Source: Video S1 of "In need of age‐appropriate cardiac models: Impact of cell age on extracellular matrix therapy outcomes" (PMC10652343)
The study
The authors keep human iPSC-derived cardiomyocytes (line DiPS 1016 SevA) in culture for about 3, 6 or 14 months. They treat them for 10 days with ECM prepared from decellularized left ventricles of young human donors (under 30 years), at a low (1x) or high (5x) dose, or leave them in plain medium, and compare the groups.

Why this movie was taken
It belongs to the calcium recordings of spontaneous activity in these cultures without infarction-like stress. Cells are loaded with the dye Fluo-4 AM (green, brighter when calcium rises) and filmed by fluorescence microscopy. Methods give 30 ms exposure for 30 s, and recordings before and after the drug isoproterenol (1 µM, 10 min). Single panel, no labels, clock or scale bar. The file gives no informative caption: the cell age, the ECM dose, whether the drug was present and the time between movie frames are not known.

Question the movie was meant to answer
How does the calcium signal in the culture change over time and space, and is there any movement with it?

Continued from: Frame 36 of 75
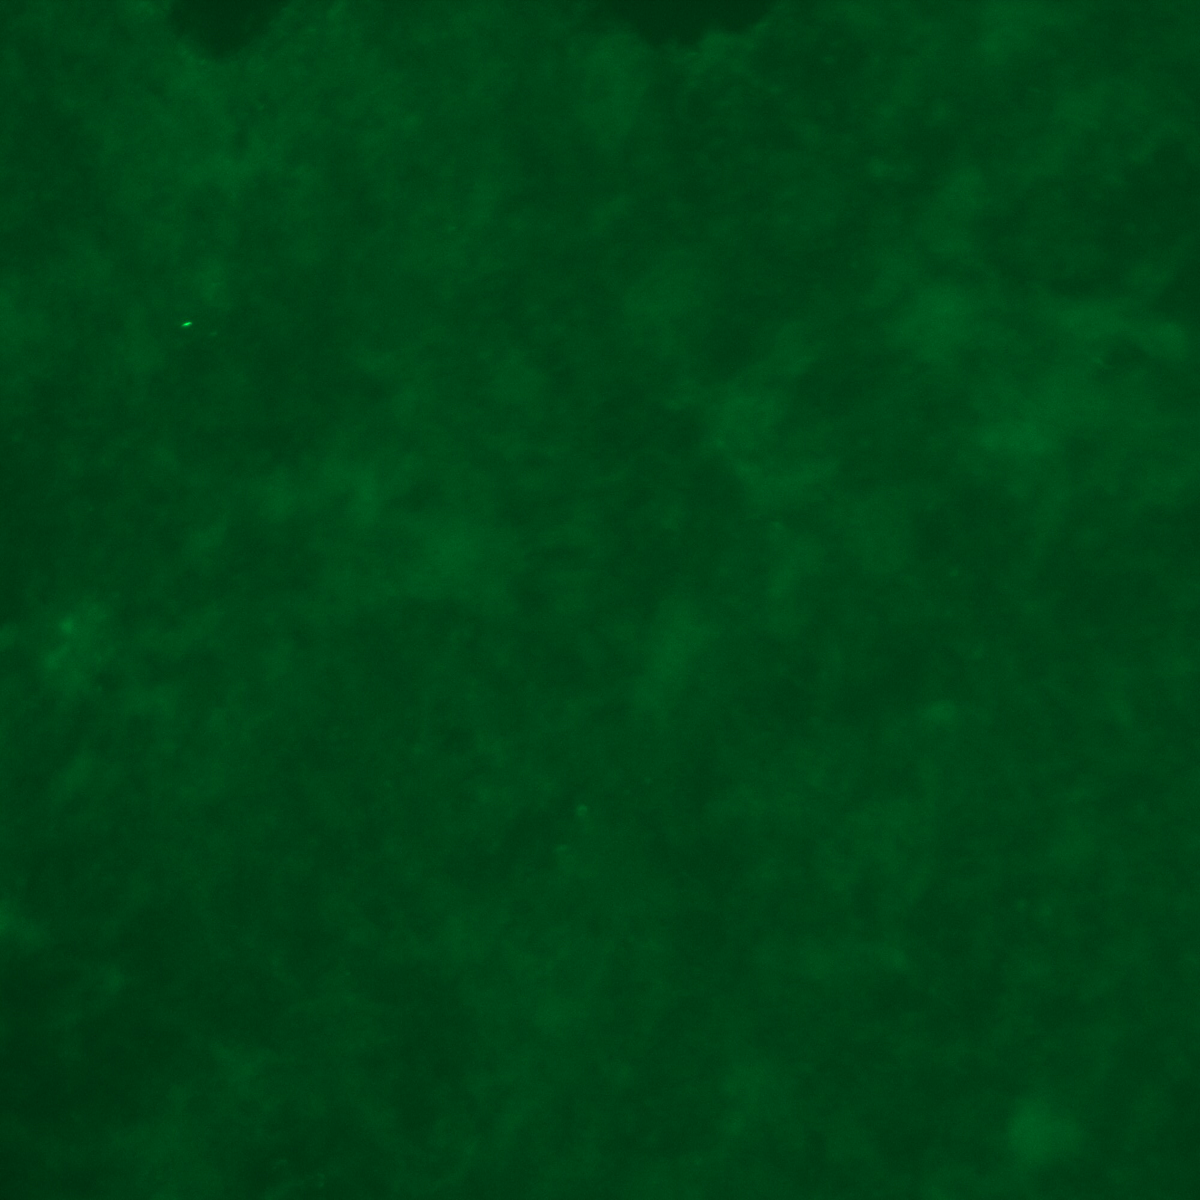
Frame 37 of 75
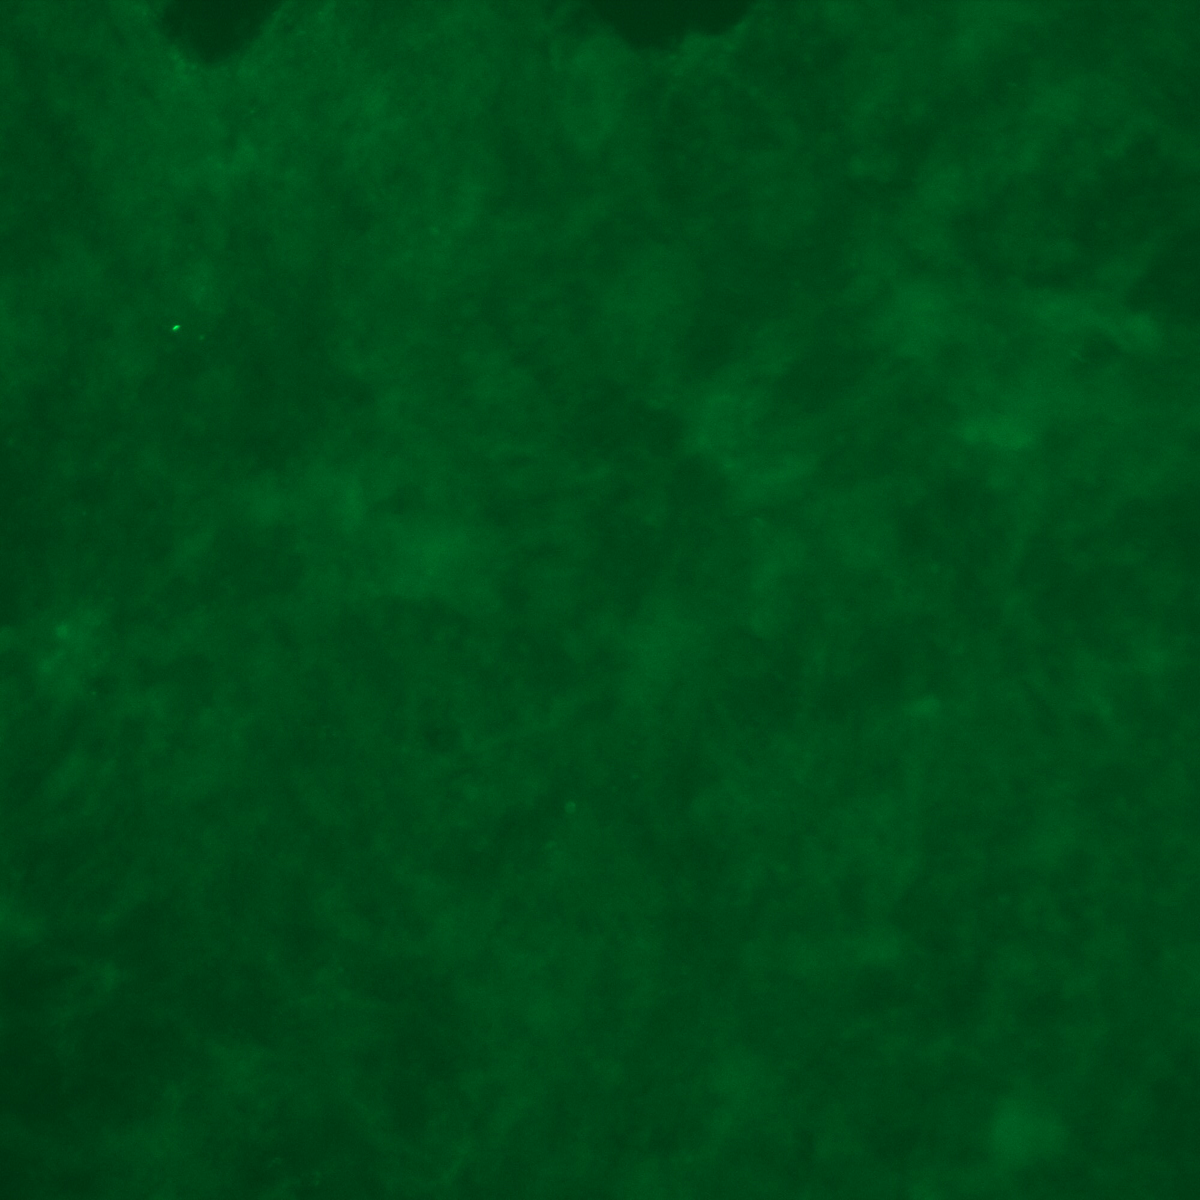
The cardiomyocytes are now shortening strongly, one frame after calcium began its steep rise. The far flank moves toward the near flank by about 1.7% of the field width, mid-sheet by somewhat more than 1% and the near flank by about half a percent, so the tissue between has shortened by roughly 1.5% in this step. Calcium bound to troponin C is probably now recruiting crossbridges, and junctions and matrix sum the force across the sheet.

Shortening is not uniform. In one part of the near flank, tissue is pulled together from both sides along the margin as well as from mid-sheet, and this area shrinks far more than the field average. The sheet thus converges on a strongly contracting patch, which can explain why the near flank travels least; firmer attachment or opposing tension outside the field could add to it.

Fluo-4 completes its rise in this step, gaining about 40% of the total, broadly and without a front. That is too much for thickening of tissue that shortened so little, although it could contribute. The convergence closely repeats the one 15 frames earlier, supporting a recurrent beat.

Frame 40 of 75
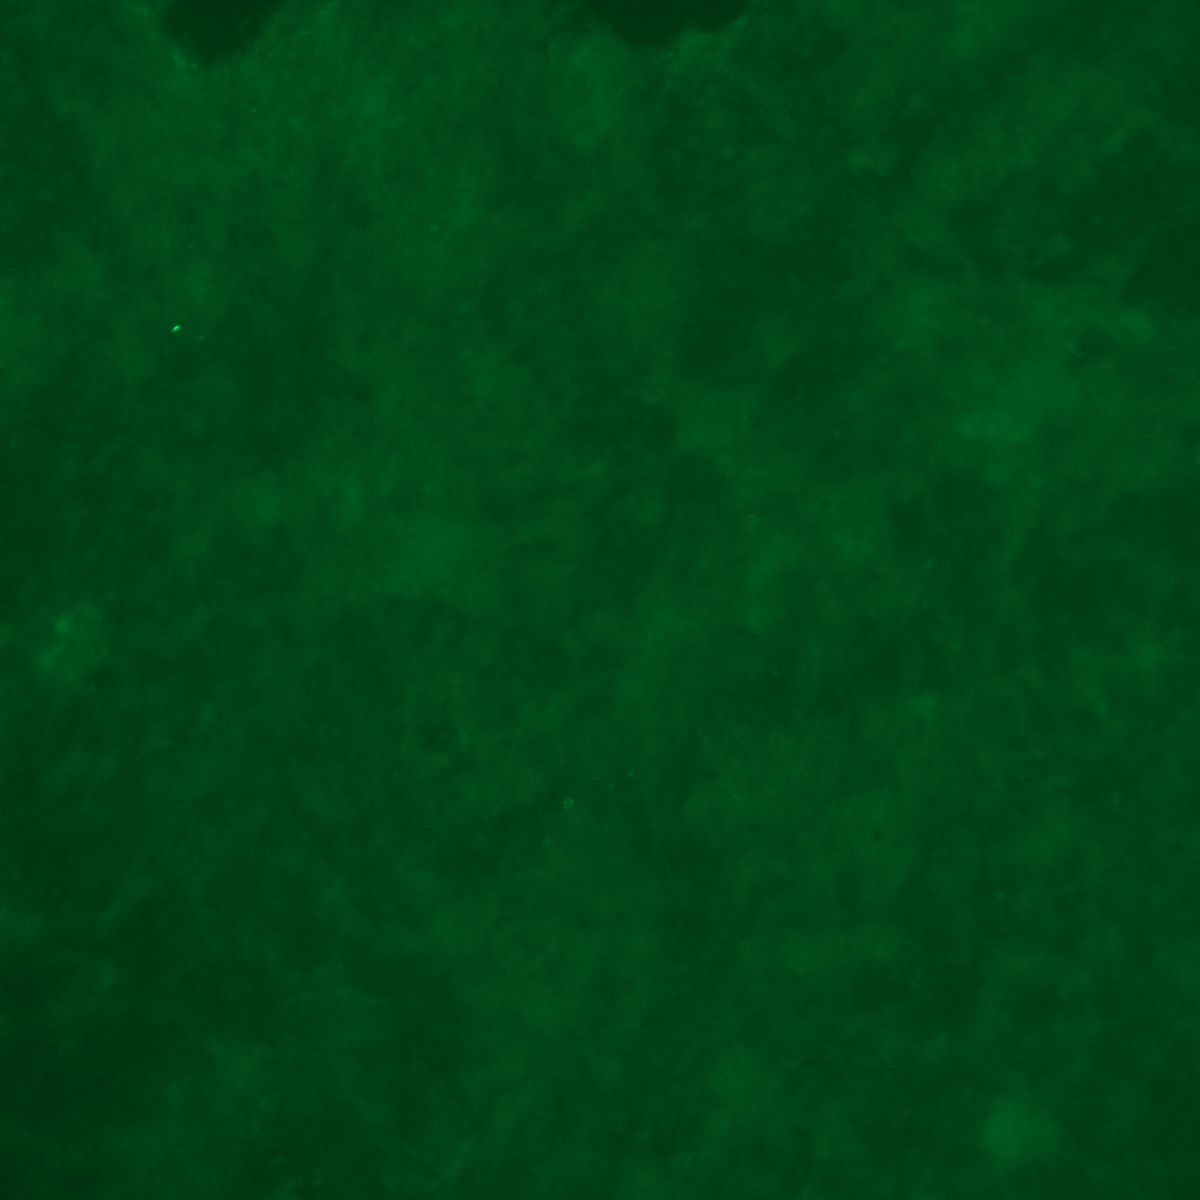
The cardiomyocytes pass from peak shortening into relaxation, with calcium falling first. Far-flank landmarks move another eight or so pixels toward the near flank in the first step, hardly shift in the second, then return by a similar amount in the third. Fluo-4 stays near its peak at first, then dims across the sheet without a front while the far flank is still held short. SERCA and the sodium-calcium exchanger have probably begun to clear calcium before enough of it leaves troponin C, and enough crossbridges detach, for the cells to lengthen. Brighter patches fade in place, so displacement explains little of the dimming, although a focus change may contribute.

Relaxation is uneven: the far flank is rebounding, while mid-sheet cells remain a few pixels toward the nearly stationary near flank. The tissue between mid-sheet and far flank is therefore lengthening first, perhaps because it is more freely attached. The sequence repeats the previous beat at nearly the same lag, supporting a regular rhythm.

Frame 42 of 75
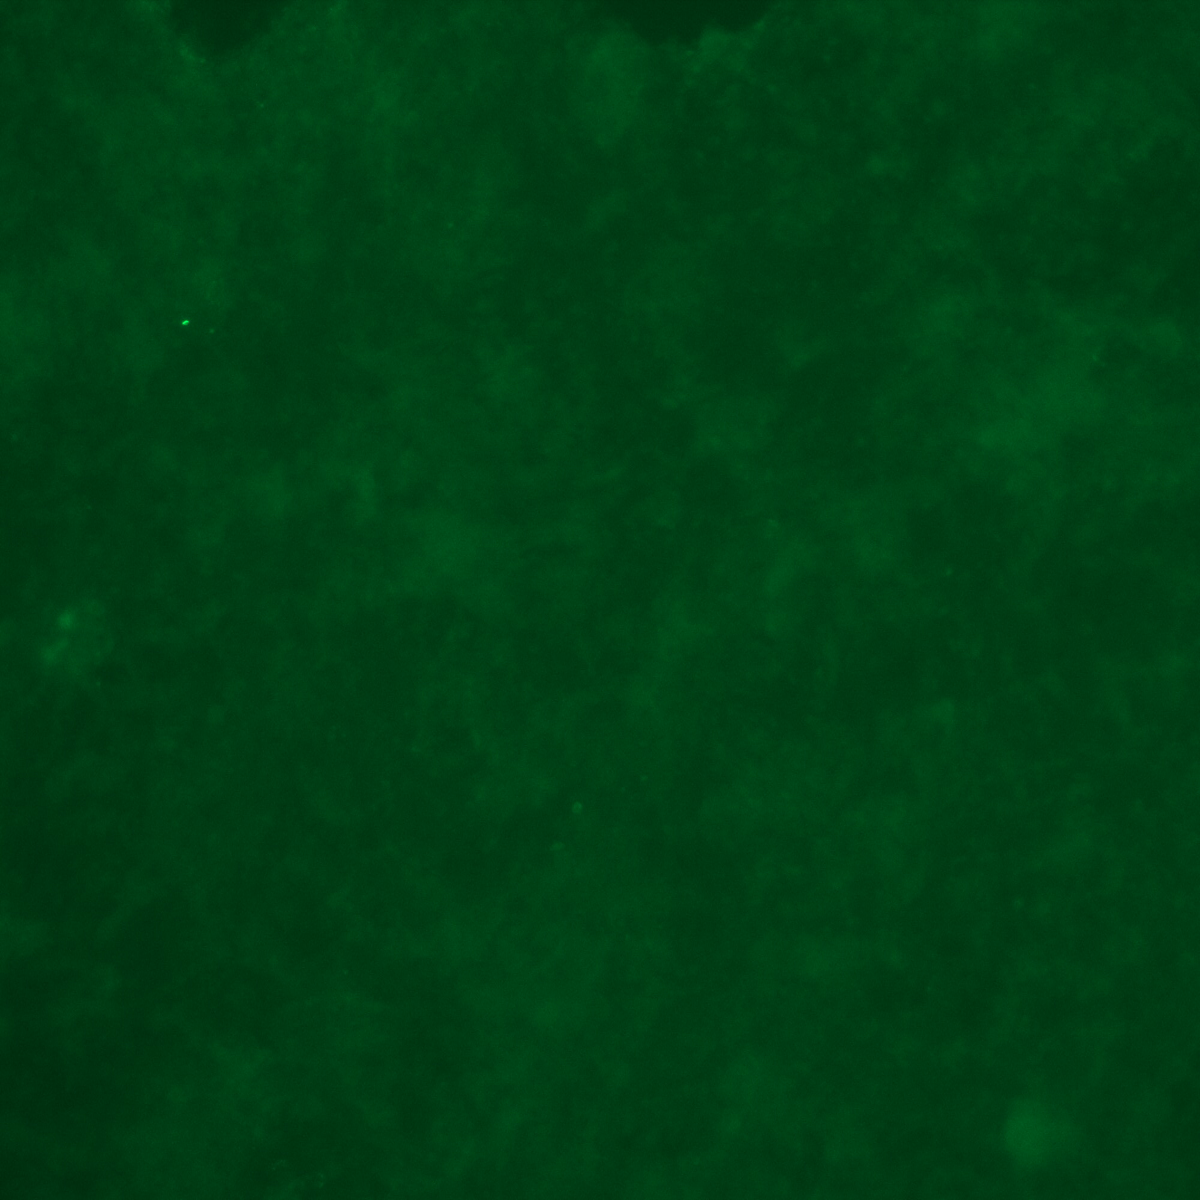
Relaxation now involves the whole sheet instead of mainly the tissue toward the far flank. Over two similar steps, the far flank moves outward by about 2% of the field width, mid-sheet by a little over 1% and the near flank by about half a percent or less, so cells on both sides of mid-sheet lengthen. Tissue by the gaps on the near side also retreats toward the margin while cells deeper in the sheet move the other way, the reverse of the earlier inward pull. Crossbridges are probably detaching in most cells while titin, matrix and neighbouring cells supply the recoil.

Fluo-4 falls at each step without a front, and its patches fade while moving with the tissue. Small debris-like specks stay sharp and bright, so weaker illumination or a large focus shift is unlikely to explain the dimming, although thinning may add to it. SERCA and the sodium-calcium exchanger are probably still clearing calcium. The sequence resembles the last beat's relaxation, but neither length nor calcium has reached a plateau.

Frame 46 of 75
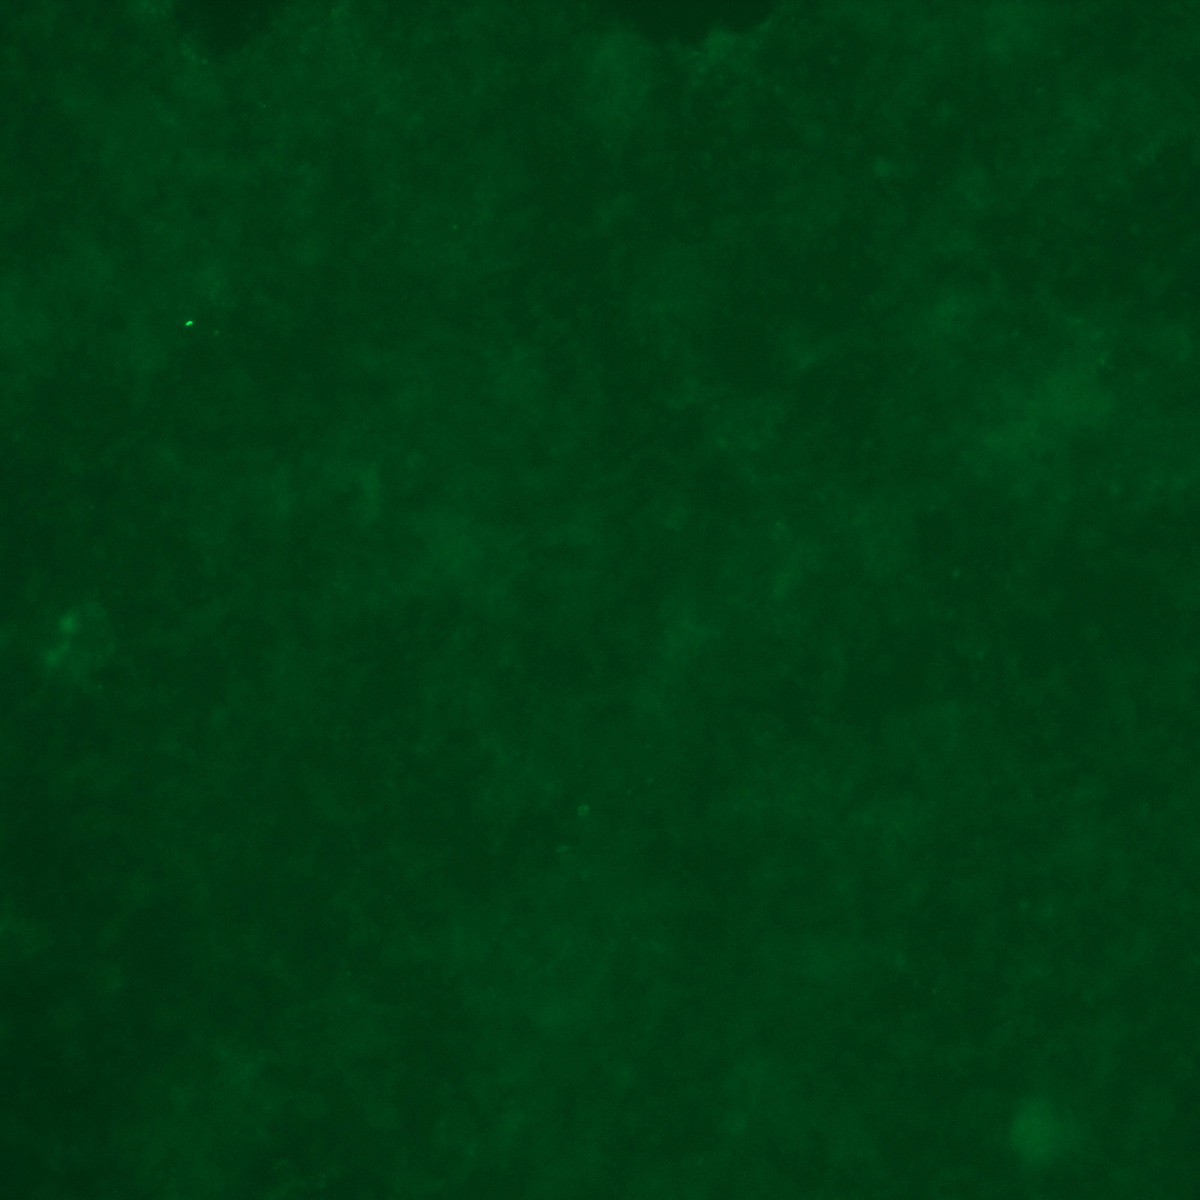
The cardiomyocytes are finishing relaxation and settling toward diastole. Most of the remaining outward movement occurs in the first step, then displacement shrinks to almost nothing. Over the whole interval, mid-sheet and far-flank landmarks move about five to seven pixels and near-flank ones about three, so the cells lengthen only slightly more and the sheet increasingly moves as one piece. Few force-bearing crossbridges probably remain, with elastic recoil from titin and matrix now nearly balanced by viscous drag.

Fluo-4 dims further across the sheet, without a front, and the brighter patches fade in step with their surroundings. The sharpest speck on the near flank stays bright, so the dimming is not simply weaker illumination. SERCA and the sodium-calcium exchanger are probably clearing the last of the transient, although a flat calcium baseline is not yet shown. This slowing resembles the end of the previous beat, about 15 to 16 frames earlier, which supports a repeatable cycle.

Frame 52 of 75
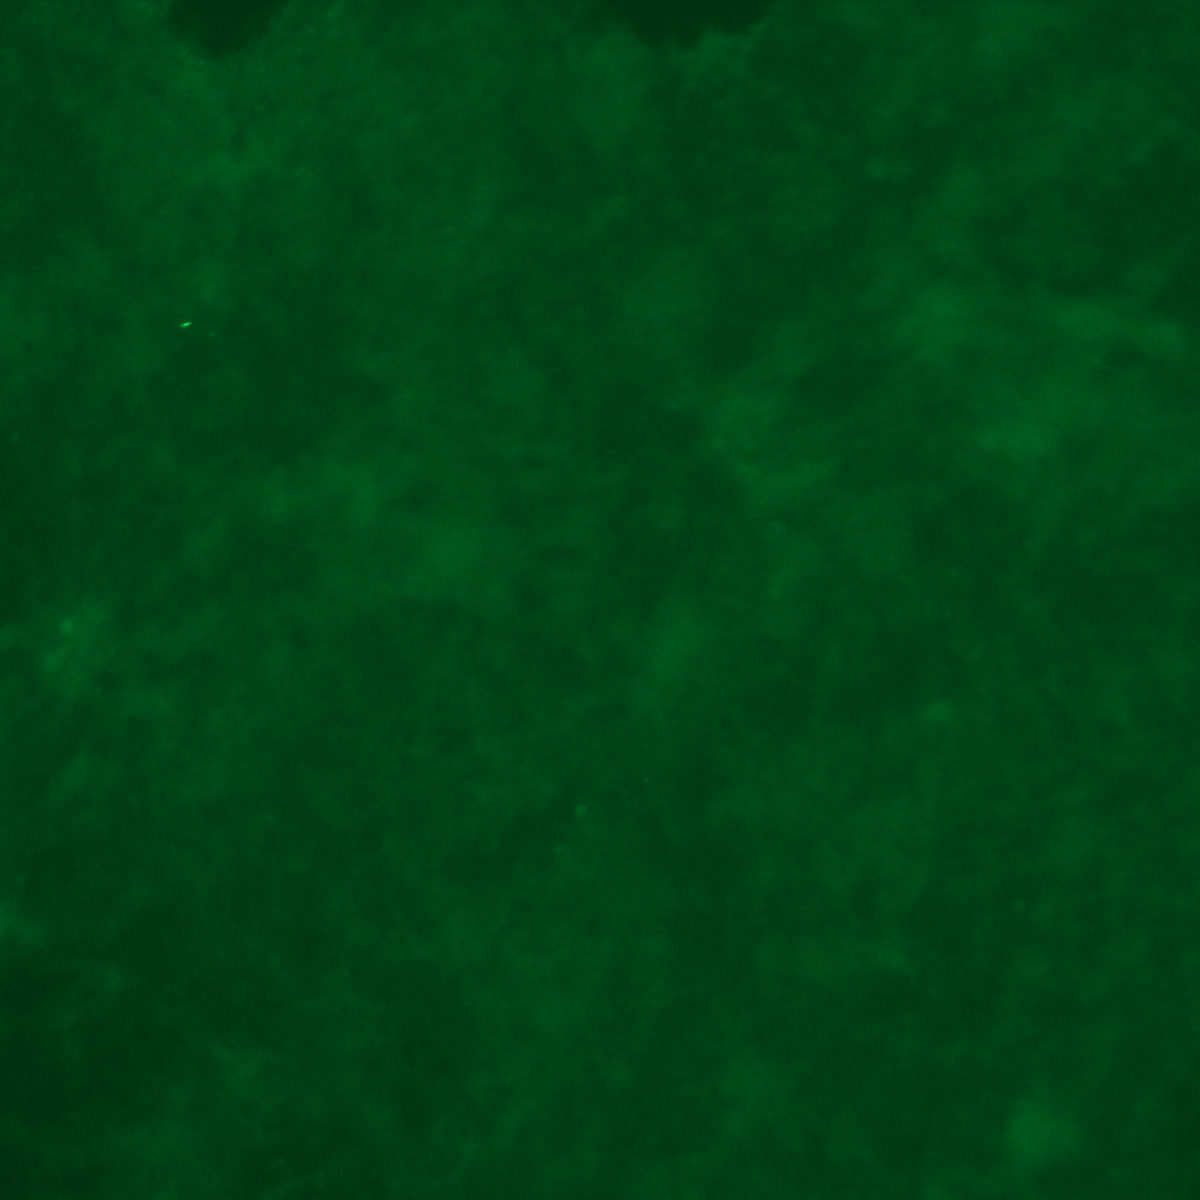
The cardiomyocytes rest in diastole and then fire a third time. For about five frames the sheet barely moves and Fluo-4 stays low, so calcium and length have reached the plateau the last note could not confirm.

Just before the general rise, the oval cell between mid-sheet and the far flank lights up again. It starts as a small spot and within one more frame brightens along its length by roughly a quarter, as much as a whole beat adds to the sheet, while its neighbours stay dark and still. It is probably not the pacemaker: its previous event came at the start of diastole and was followed by several quiet frames, so its timing is not tied to the sheet's firing. Spontaneous release within this cell remains the likely reading.

Fluo-4 then climbs across the whole field, reaching nearly two thirds of its rise in one step, with no sharp front. The near flank is again a little further along than mid-sheet, not the tissue around the oval cell. Shortening is already starting: the near-flank speck is streaked and one gap deepens, but the sheet has made less than a fifth of its movement.

This upstroke comes 16 frames after the previous one, so spontaneous firing looks nearly regular. The rate remains unknown without the frame interval.

